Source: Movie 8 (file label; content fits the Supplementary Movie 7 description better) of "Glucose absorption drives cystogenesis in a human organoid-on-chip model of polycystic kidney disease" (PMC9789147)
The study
The authors grow kidney organoids from gene-edited human pluripotent stem cells lacking a PKD gene, place them in microfluidic channels, and test how flow, medium volume and glucose affect them.

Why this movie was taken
To follow a fluorescent glucose analogue, 2-NBD-glucose (36.5 µM), given under continuous flow for 24 h, then replaced for 24 h by medium with only unlabelled glucose. Left panel ("phase"): phase contrast. Right panel ("glucose"): GFP channel, where green reports NBD-glucose, in medium as well as tissue. Scale bars 500 µm. The first and last frames seem to show different organoids, so clips probably play one after another. Unsure: the supplement lists one PKD2-/- organoid for Movie 8 and three PKD1-/- organoids for Movie 7; this layout fits the latter better, so the genotype is uncertain. Frame interval not stated; the frames seen carry no clock.

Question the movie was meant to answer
How does the green signal in the organoids and any cysts change over time during labelling and after the switch to unlabelled medium?

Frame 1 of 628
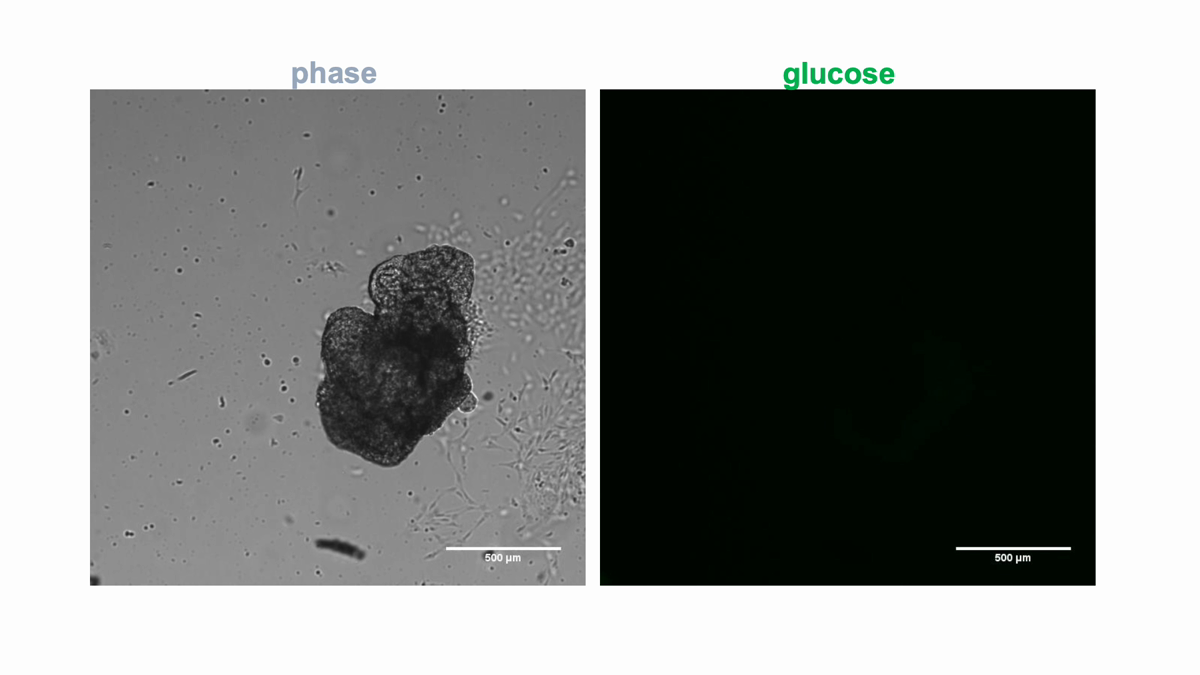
This is a human kidney organoid, a stem-cell-derived cluster of nephron-like tubules, podocyte-rich regions and stroma, here most likely lacking PKD2: the supplement lists a single PKD2-/- organoid for this movie. In kidney, proximal tubule cells take glucose from the lumen through apical SGLT transporters, with sodium, and release it basally through GLUTs; water can follow the solute. In mouse proximal tubules an SGLT2 inhibitor did not slow NBD-glucose uptake, which was attributed to entry through two-way basolateral GLUT2 [PMC8347119], so uptake alone does not identify the transporter or the membrane face. Organoid tubules have no urinary outlet, so transported solute and fluid could collect in a lumen or in the tissue. Loss of polycystins predisposes tubules to swell into cysts. Flowing NBD-glucose past the organoid tests where sugar enters, and the later switch to unlabelled glucose tests whether it is retained. Some analogue can be phosphorylated and trapped in cells, so signal alone will not separate transport from metabolism.

The organoid is now a compact, lobed mass nearly 1 mm long. Its thick core blocks light, while the rounded lobes at its edge are more translucent; one thin-walled lobe and a small side vesicle may be early cysts or dilated tubules, but no large clear cyst is visible. Spindle-shaped cells, probably stromal, lie spread beside it on one side, probably having migrated out. Medium and tissue are almost dark in the glucose channel, so little tracer has arrived; the trace outline of the organoid may be autofluorescence.

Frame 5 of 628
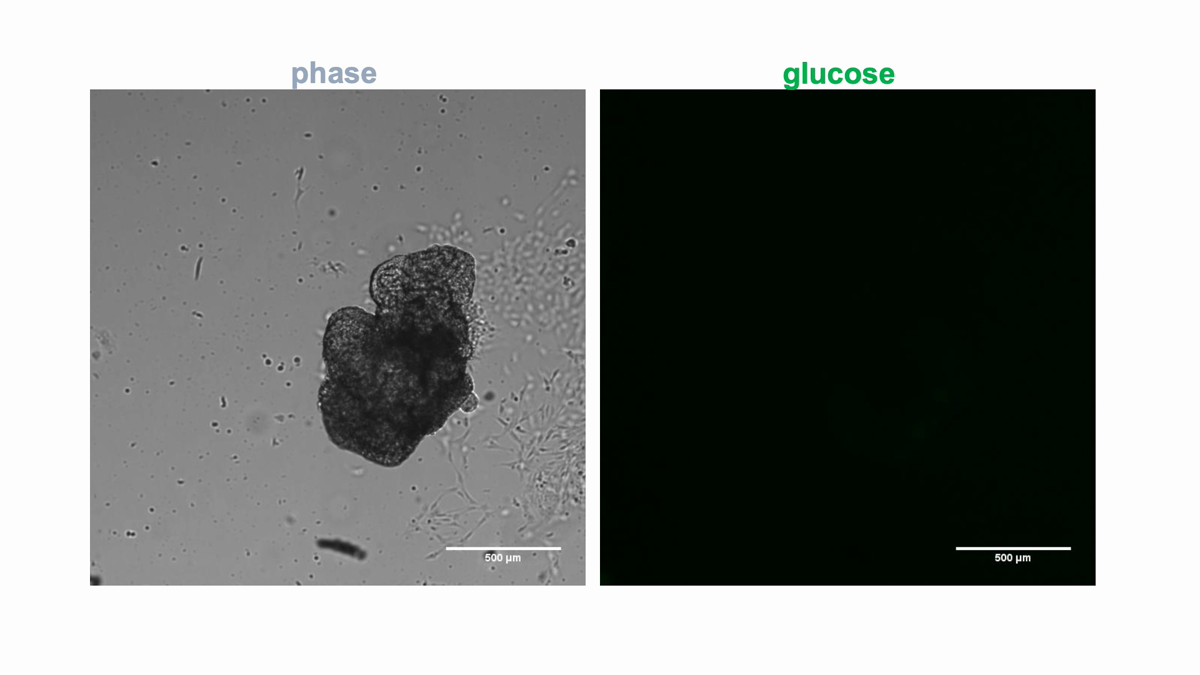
The organoid has not visibly begun to take up NBD-glucose. Its glucose signal stays at the level of the faint initial outline, with no gain larger than the flicker between frames, and the medium around it is just as dark. Because the medium should brighten as labelled sugar arrives, the tracer has probably not yet reached the tissue in detectable amounts, so this darkness says nothing about whether the tubule cells can transport glucose.

The organoid also keeps its size and lobed outline, and neither the thin-walled lobe nor the side vesicle swells, so there is no net fluid accumulation large enough to see. The spindle-shaped outgrowth cells stay spread beside it, and they probably help hold it in place while loose particles shift around it. This stretch therefore serves as a short baseline for judging later uptake and swelling.

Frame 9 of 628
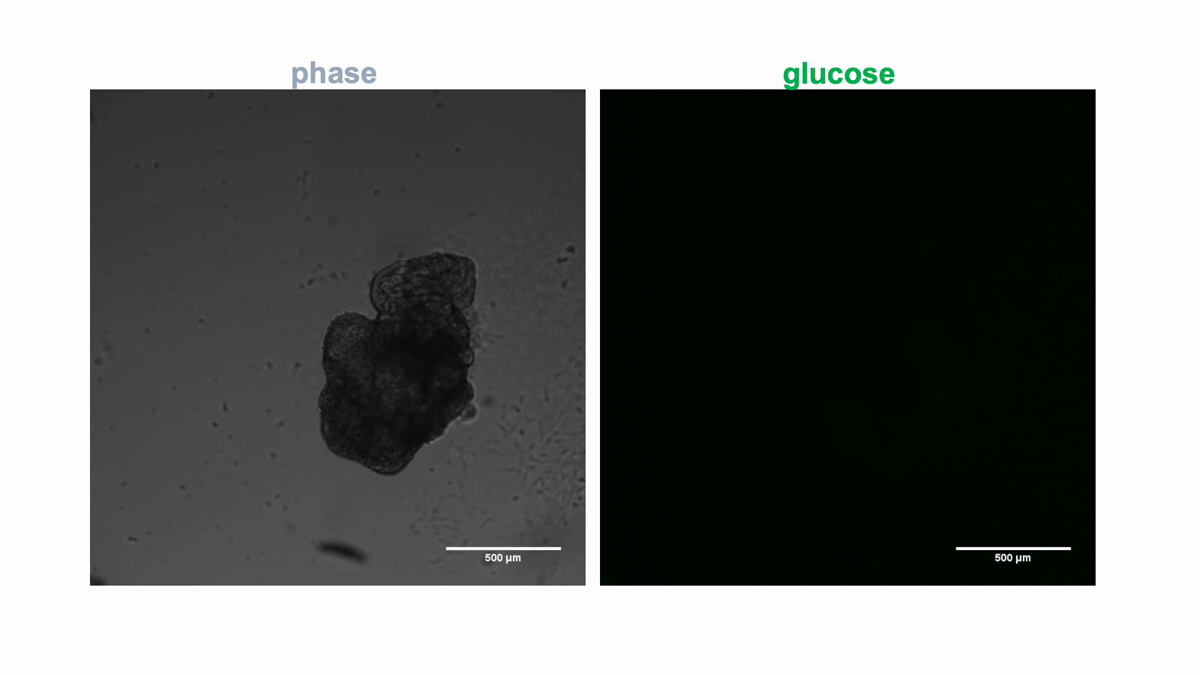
The organoid still shows no detectable NBD-glucose uptake. Tissue and medium both remain almost dark, and the faint trace over the organoid has not strengthened, so the baseline continues and the tubule cells' transport capacity is still untested.

The tissue keeps its size and main lobes, with no swelling that would indicate net fluid entry. The whole phase field dims and the focal plane shifts, so the darker core cannot be read as denser or dying tissue, nor the fainter outgrowth cells as detachment. At this focus, the thin-walled upper lobe shows a smooth rim around a folded, mottled interior. That texture fits packed tubules or a cell-filled lobe better than one open, fluid-filled cyst, which weakens the earlier suggestion that it is an early cyst. A small rounded profile on the organoid's flank, near the outgrowth, is also clearer and could be a tubule or vesicle newly in focus rather than newly formed.

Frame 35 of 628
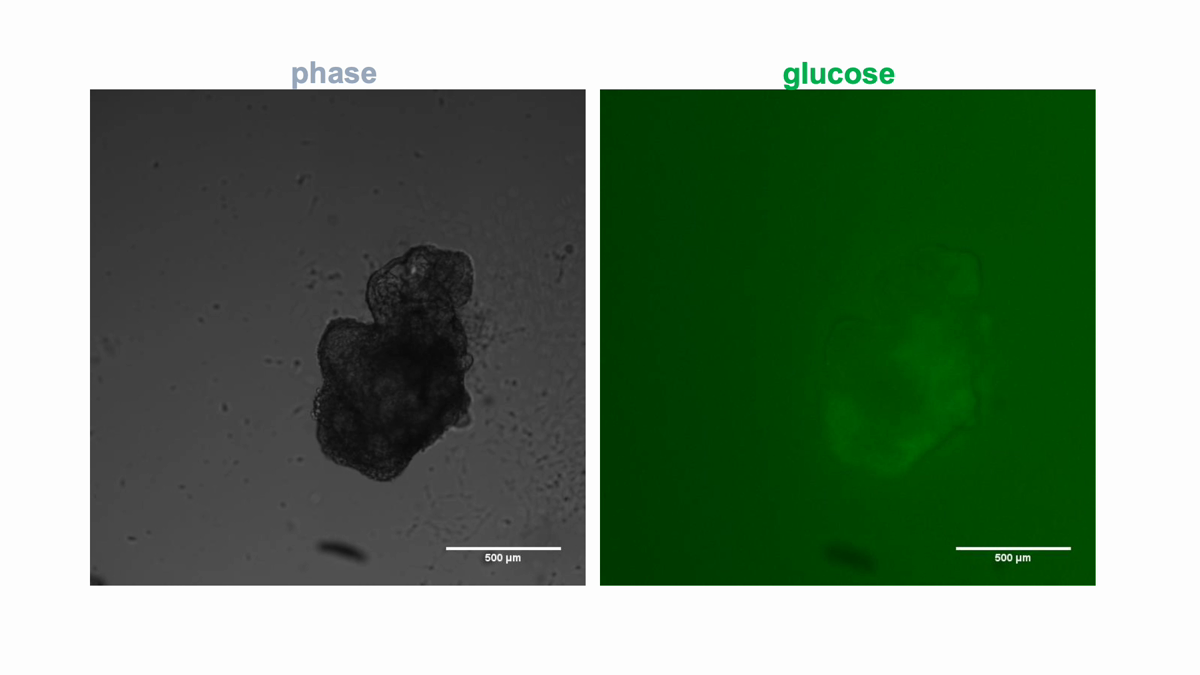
The organoid is now taking up NBD-glucose. The tracer reaches the medium first: its signal rises steeply, then nearly levels off. At first the upper lobe and thick core stand out darker than the medium, as expected if unlabelled tissue displaces tracer solution. The lower rim and central flank then become brighter than the medium, followed by the upper lobe, where one side now exceeds it. Because tissue signal keeps climbing while the medium is nearly steady, cells or enclosed spaces are probably concentrating or retaining tracer; earlier autofluorescence was too weak to explain this. The patchiness could reflect tubules with different SGLT or GLUT activity, but penetration and light loss through the dark core also contribute.

The upper lobe becomes more rounded and bulges slightly, with a small clearer patch inside. A lumen may be opening there, although refocusing or tissue rearrangement could look similar. There is no large cyst, and signal at this resolution cannot be assigned to cytoplasm or lumen.

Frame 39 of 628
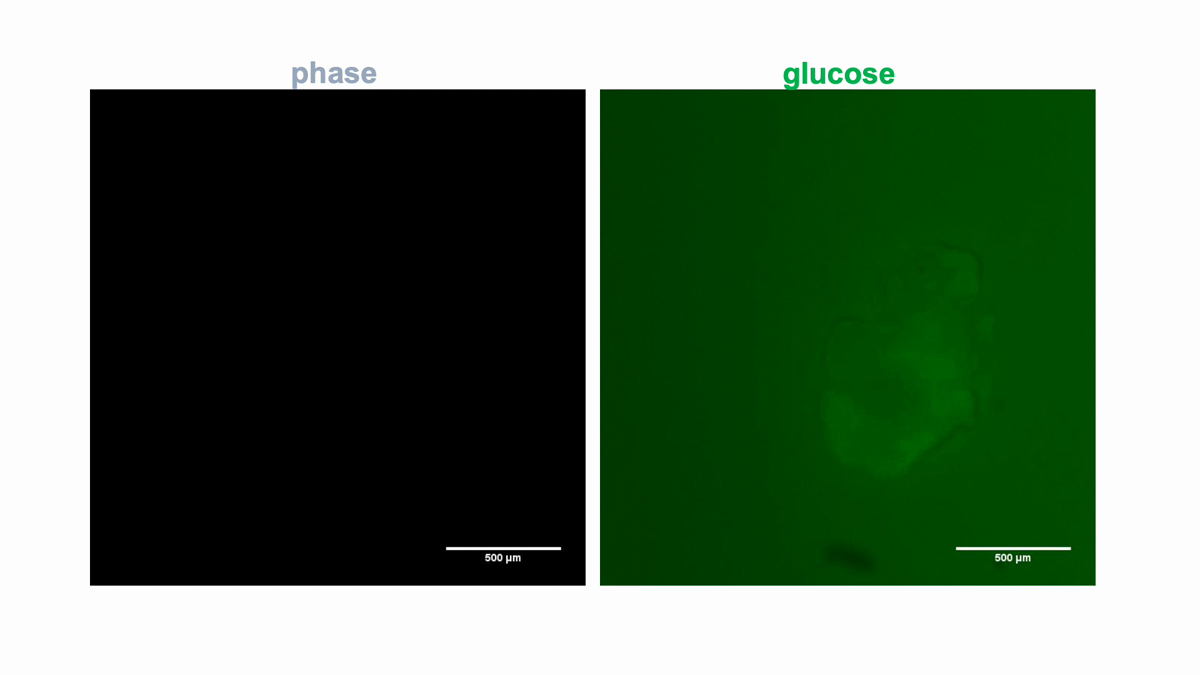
The organoid is holding the NBD-glucose it has taken up, and any further gain over this short interval is small. The lower rim, the central flank and one side of the upper lobe stay brighter than the nearly steady medium, while the left shoulder and part of the core remain close to medium level. The same regions stay bright, but the interval is too short to tell a lasting difference between tubules, such as more transporter activity or tracer held in enclosed spaces, from slower penetration into the thicker parts; unequal light loss through the core also contributes. Their edges look somewhat crisper, which could be a small focus change rather than new uptake.

Phase imaging has been switched off for the labelling period, but the organoid's fluorescent outline keeps its size and lobes, so the tissue is still in place without obvious swelling. Whether the clearer patch in the upper lobe is an opening lumen cannot be followed here.

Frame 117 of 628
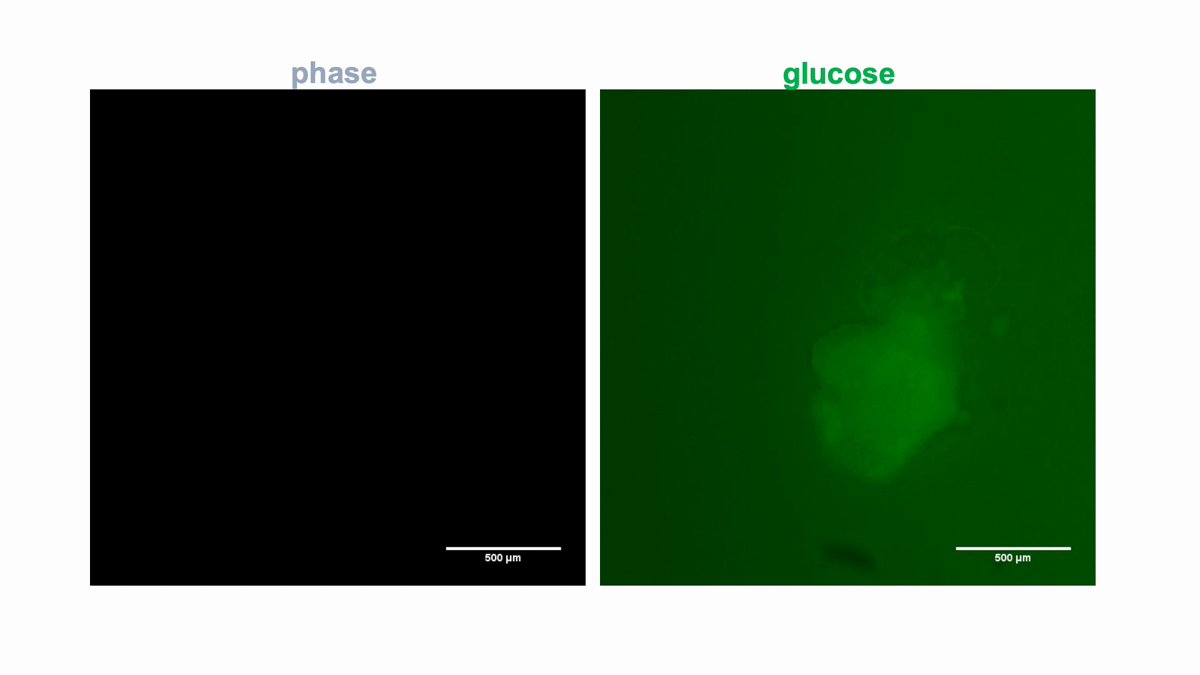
The organoid keeps accumulating NBD-glucose while its upper lobe begins to swell into thin-walled cysts. With the medium nearly steady, tracer signal gradually fills the left shoulder and the formerly dim core, which becomes one of the brightest regions. The core was therefore lagging, through slow penetration or slow uptake, and fixed light loss cannot explain its later brightness. Cells are probably concentrating or trapping the analogue, although thick tissue also adds signal through its depth.

In the upper lobe, the bright side draws down into a small patch near the base, as rounded, thin-rimmed outlines bulge outward, most clearly in the later half. This revives the early-cyst interpretation. Their interiors look close to medium level, so fluid is probably entering without strong tracer enrichment, perhaps following transported solute. Widefield light from surrounding medium hides the true luminal concentration, however. The main body does not swell visibly.

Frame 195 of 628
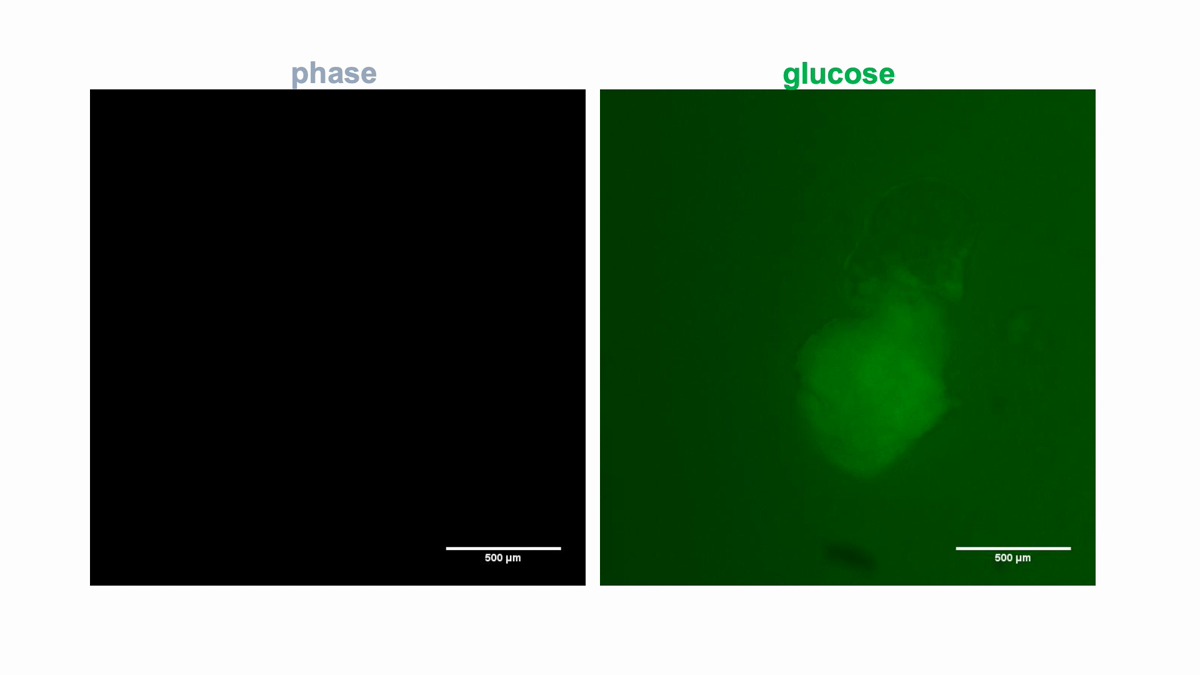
The organoid's upper lobe inflates into a larger cyst while the main body goes on accumulating NBD-glucose. The small rounded outlines give way to one broad, thin-rimmed dome about 500 µm across, most of its expansion coming in the first half of the interval. This strengthens the cyst interpretation, since a focus change alone would not carry the rim so far outward. Fluid is probably entering faster than it leaves and stretching the epithelium. If the transporting apical face points outward, glucose and sodium absorption could draw water inward, but chloride secretion into the lumen could also fill it.

The filling is interrupted once. Late in the interval the dome's top drops by about 70 µm between two successive images while its base stays put, then climbs back to its former height. A sudden loss followed by slower recovery suggests that the stretched wall briefly let fluid out and resealed, though no opening is visible.

The cyst interior stays close to medium level, so swelling does not bring a visible store of tracer. Brighter tissue remains at its base, probably uninflated tubules or thicker wall. The core brightens modestly against steady medium, consistent with continued uptake or trapping. The body does not clearly enlarge, so the swelling is local.

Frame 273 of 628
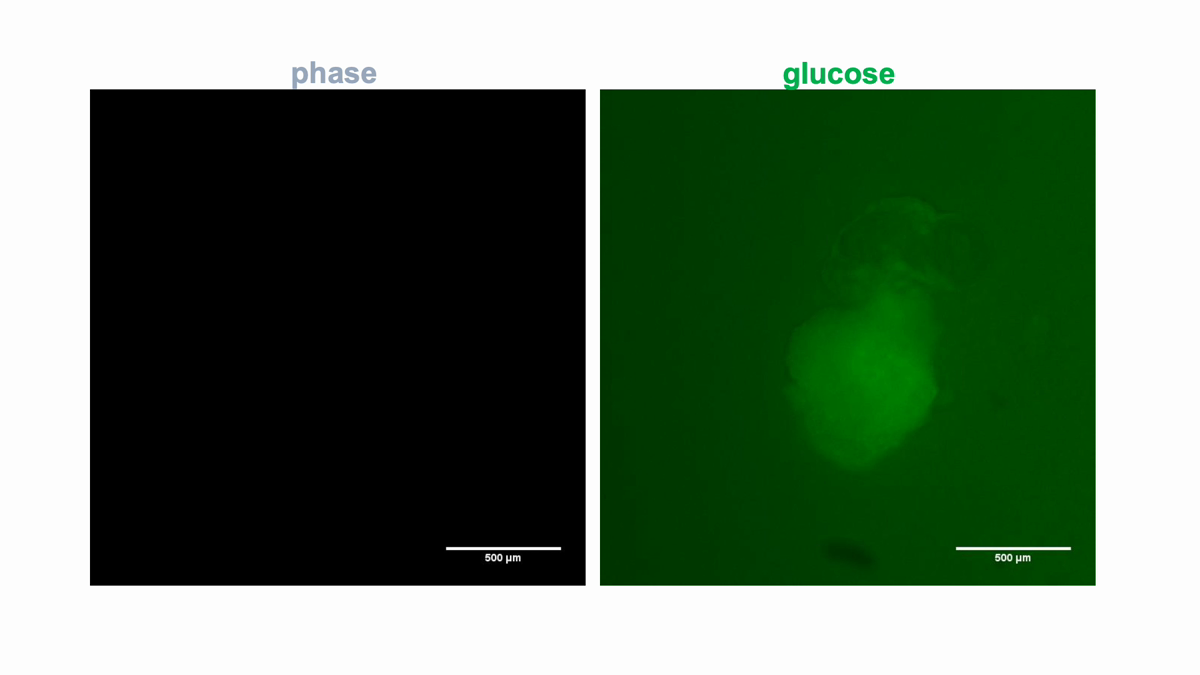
The organoid's upper cyst expands a little further, then partly collapses, so its fluid balance has reversed. The thin-walled dome reaches its tallest around the middle of the interval, and a rounded pocket already begins to bulge from its right flank before it falls. The dome then loses roughly a quarter of its height, a quick first drop followed by a slower decline, while the pocket grows outward and becomes a distinct round vesicle that stays visible to the end of the interval. Fluid is probably shifting into the pocket as well as leaving the lobe, although rotation could expose it more fully.

The dome's wall becomes brighter and more folded, as expected if a stretched epithelium slackens and packs more labelled cells into the light path. A leak or small rupture could explain the quick drop, since slow reabsorption would probably give a gentler decline, but no breach is visible. The lobe therefore contains at least two compartments or one chamber partly divided by a fold.

The cyst interiors stay near medium level, with no visible burst of tracer on collapse. The core remains bright, with at most a small gain; steady medium shows that washout has not begun.

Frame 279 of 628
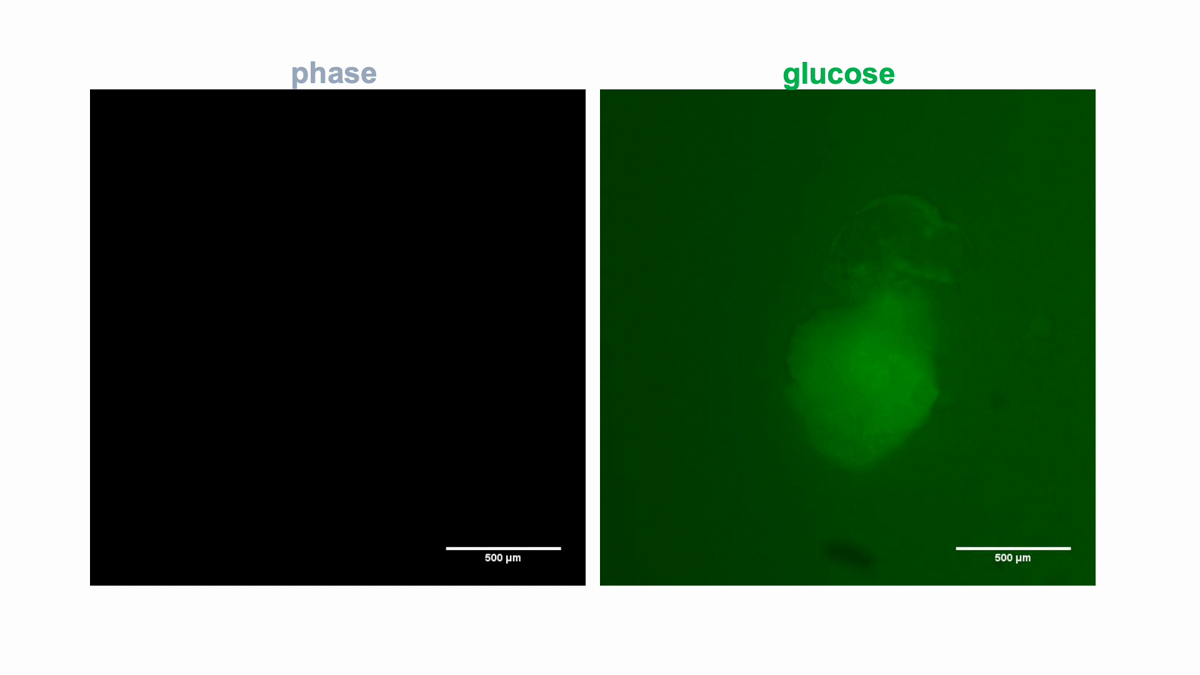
The organoid's side vesicle partly collapses while the larger cyst dome holds its height. Between two successive images the vesicle's outer edge pulls inward by about 90 µm and its profile shrinks, yet the top of the dome stays level and its rim traces a smoother arc. So abrupt a change suggests that fluid left the vesicle, either outward through a brief leak or into the neighbouring chamber; a roll of the floppy, thin-walled lobe could add to it, and no opening is visible. The dome still encloses fluid, and there is no clear refilling.

The bright strand at the vesicle's base sharpens, probably because folded wall or uninflated tubule has turned edge-on or come into focus, rather than because it took up more tracer. The core holds its NBD-glucose signal against unchanged medium, so uptake is near a plateau and washout has not begun. Cyst interiors stay near medium level, with no new tracer store.

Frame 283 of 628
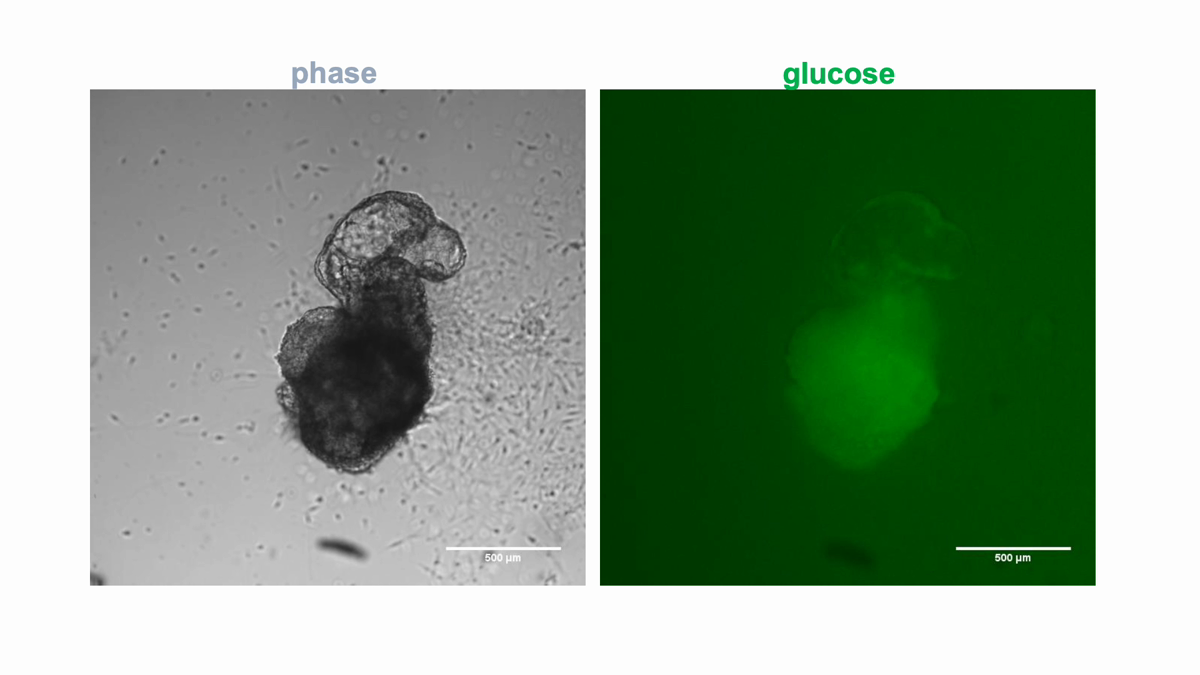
The organoid's cystic lobe still encloses fluid and shows no clear refilling or further collapse over this short interval. Returning phase contrast shows a large clear chamber, a rounded vesicle on its right flank and a smaller pocket near the base, separated by darker folds. This supports more than one compartment, though whether they connect is unclear. Compared with the packed, mottled lobe seen early on, open lumens have since formed, which supports real cyst growth. The vesicle keeps its reduced size and still has a rounded outline, so it lost volume without flattening completely, and the bright strand lines up with its lower wall.

NBD-glucose follows the tissue: the dense core and neck are bright, while the clear lumens stay near medium level. Cells probably hold most of the tracer, although thickness also boosts the core's signal. Phase imaging was resumed for the washout, but the medium is still fully labelled, so the unlabelled medium has not yet visibly reached the tissue. The cyst walls fade slightly, probably through softer focus. Spindle-shaped cells remain spread beside the organoid, probably anchoring it.

